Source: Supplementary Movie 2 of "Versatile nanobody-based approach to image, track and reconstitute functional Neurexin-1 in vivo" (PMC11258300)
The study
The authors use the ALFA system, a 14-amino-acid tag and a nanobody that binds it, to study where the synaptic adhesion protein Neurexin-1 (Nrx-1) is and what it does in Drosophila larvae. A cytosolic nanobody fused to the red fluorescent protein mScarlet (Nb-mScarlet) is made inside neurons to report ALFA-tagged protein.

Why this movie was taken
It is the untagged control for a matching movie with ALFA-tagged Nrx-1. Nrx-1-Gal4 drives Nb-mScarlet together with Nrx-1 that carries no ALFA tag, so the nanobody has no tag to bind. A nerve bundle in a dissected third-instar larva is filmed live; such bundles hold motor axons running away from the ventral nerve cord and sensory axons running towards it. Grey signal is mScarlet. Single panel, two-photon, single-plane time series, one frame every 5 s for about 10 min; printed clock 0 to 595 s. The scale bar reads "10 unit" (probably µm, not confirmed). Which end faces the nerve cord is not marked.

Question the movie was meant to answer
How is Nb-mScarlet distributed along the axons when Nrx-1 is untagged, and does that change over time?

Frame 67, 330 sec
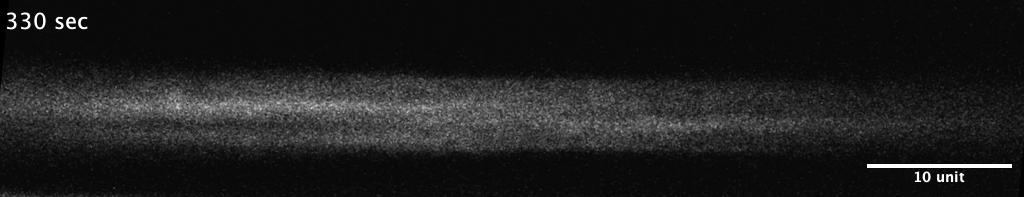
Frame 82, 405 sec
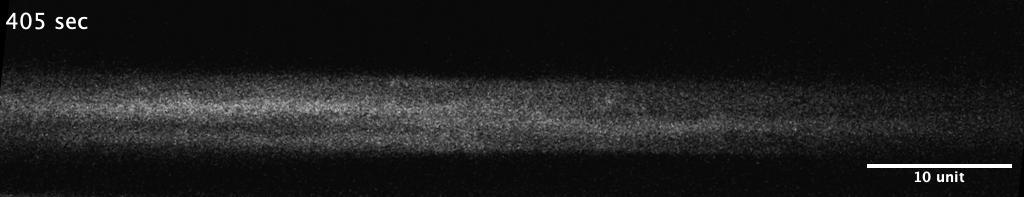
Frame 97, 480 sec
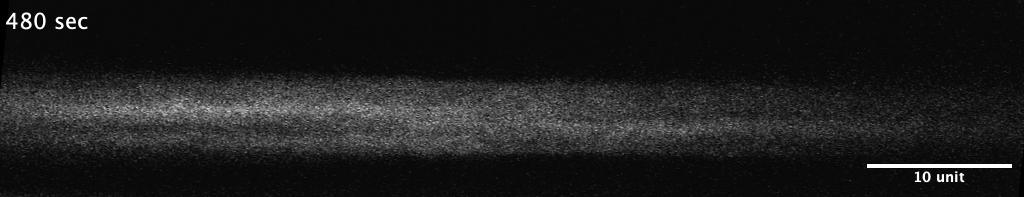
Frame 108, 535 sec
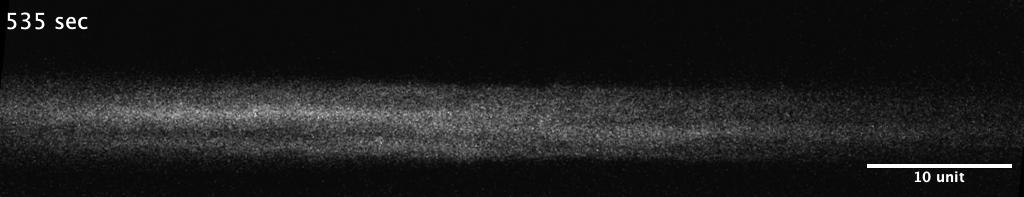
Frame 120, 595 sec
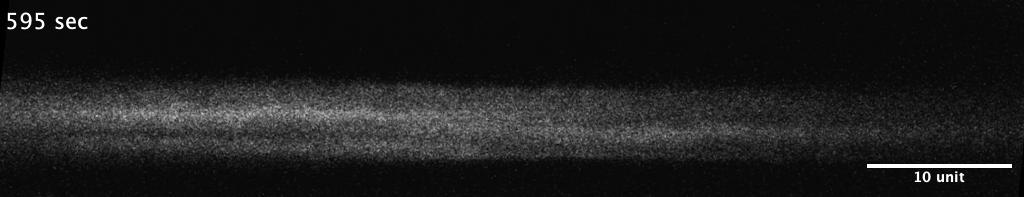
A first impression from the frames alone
One compact spot runs along an axon lane although the nanobody has no tag to bind. Seen: the frame-by-frame notes record a spot about 0.5 µm wide (if the bar is in µm) that advances in every frame from 540 to 570 s. It covers about 18 µm at roughly 0.6 µm/s with no reversal, and is lost at 575 s. In the contact sheet it is faintly visible at 560 s next to the central strand; one frame alone would not establish it. Known: this speed fits microtubule motors and is too fast for the net drift of slow transport. Inference: an axon is carrying an organelle that is brighter than the cytosolic pool without ALFA-Nrx-1. It could be an autofluorescent organelle, a lysosome or autophagosome holding mScarlet, or a small aggregate of the reporter. This matters because any of these could add a background of moving puncta to the tagged movie that is not Nrx-1.

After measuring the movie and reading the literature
A lone moving spot in a "no-vesicle" control
In the one control nerve movie of this kind, which the paper says shows no moving vesicles, one small bright spot runs roughly 13 to 18 µm along the nerve in 25 to 30 s; what it is was not tested.

The limits come first: this rests on 1 spot in 1 movie. No marker, second colour, driver-free nerve or repeat of this genotype is available, so the identity of the spot is untested.

The movie is the untagged control. Nb-mScarlet has no ALFA tag to hold, and the paper says axons fill evenly with no mobile vesicles. For most of ten minutes the pixels agree. From 540 to 570 s, however, one compact spot enters at the left and runs along a dim lane just above the bright central strand. It is visible in brightened crops.

Frames 110-115 are firm: 13.4 µm in 25 s, 0.54 µm/s, every step forward. Frame 109 is fainter and is picked up by one of two detectors; with it the run is 17.5 µm in 30 s. The spot is about 0.4 µm wide and 1.6-2.0 times as bright as the same place in neighbouring frames. It steps 23-59 px per frame, far more than tissue drift. A straight-track search peaks here at 5.67, against at most 3.83 in 15 frame shuffles. A separate linker finds the 6-frame track and none as long in 50 shuffles. The same linker recovers the obvious particle in tagged Movie 1. Going against a clean result, it also returns a 5-frame run in frames 1-5, beside the field jump, which I discount as a background error; and no outside-nerve null was run.

The first reader's observation is confirmed. The interpretation is only partly supported. Motor-driven transport is the best inference from speed and direction. A lysosome or autophagosome holding mScarlet is the likeliest cargo, because mScarlet survives lysosomes and is reported to accumulate there in neurons. Compact puncta in untagged somata of Movie 6 fit, but they hardly move and come from another driver. Autofluorescence, an aggregate, off-target binding or a particle outside the axons are not excluded. Anterograde or retrograde cannot be called.

The speed is above the published tagged means (0.20-0.24 µm/s) but inside their range (maximum about 0.59 by eye), so it does not set this spot apart from tagged vesicles. The other untagged movies showed no such spot, but that test failed on its tagged comparison too, so it does not count.

The paper does not report the spot. Its Fig. 6b kymograph appears to cover the same movie but shows no track at printed resolution; averaging across the nerve hides it in my hands as well.

So 'no mobile vesicles' is too absolute for this one movie. One spot in ten minutes does not overturn the contrast with tagged animals; it argues for blind scoring of several untagged and driver-free nerves.

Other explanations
(1) Autofluorescent organelle (about 22%): for, two-photon excitation, single band; no measurement here speaks against it. (2) Small reporter aggregate riding a carrier (about 15%): for, RFP aggregates in neurons are known for mCherry; untested. (3) Off-target nanobody binding, or tagged protein present by genotype error (about 8%): the low count (1) argues weakly against frequent binding. (4) Particle outside axons, in or on the nerve sheath or moved by bath flow (about 8%): for, Movie 1's brightest particle runs along the very edge of the bundle; against, this spot lies inside the labelled outline and keeps y to about 6 px. (5) Noise, drift or splice (about 2%): against, shuffles and two detectors.

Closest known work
Nearest opened: PMC9278655, which states mCherry and mCherry-derived mScarlet accumulate in lysosomes in neurons (citing others); no motion shown, mammalian neurons. Also opened: PMC11258300 (source; states the opposite for this control); PMC10085801 (red FPs incl. mScarlet survive lysosomal proteases and can mislocalise a fusion; C. elegans); PMC9672966 (Arl8-positive vesicles moving both ways in Drosophila axons, labelled cargo); PMC5966444 (soluble ChAT flow in fly larval sensory axons, by FRAP); PMC5427517 (CTB carriers moving retrogradely, fast class >0.5 µm/s, mostly cultured hippocampal neurons); PMC6176938 (Arl8 and axonal transport in Drosophila; returned passages gave no speed). Abstract only: PMC8025234, PMC12772503. What is left as new: one moving spot in one untagged NbALFA-mScarlet nerve, which I did not find described in the 7 papers opened or in 8 searches.

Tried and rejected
Drift or the 35 s jump as cause (rejected); chance alignment (rejected against shuffles); spot continuing in frames 116-120 (not found); other tracks in this movie (only runs in frames 1-11 beside the jump, discounted); Movie 5 nerve kymographs (negative, but positive control in Movie 3 also failed, so does not count); puncta counts Movie 6 vs 4 (similar counts, e.g. 108 vs 126 in frame 1, because the threshold also picks up texture; discarded); the claim that the control spot is dimmer or of another class than tagged spots (dropped: z is not comparable across movies, dim tagged tracks have z about 9 against 7, and 0.55 µm/s lies inside the published tagged range).

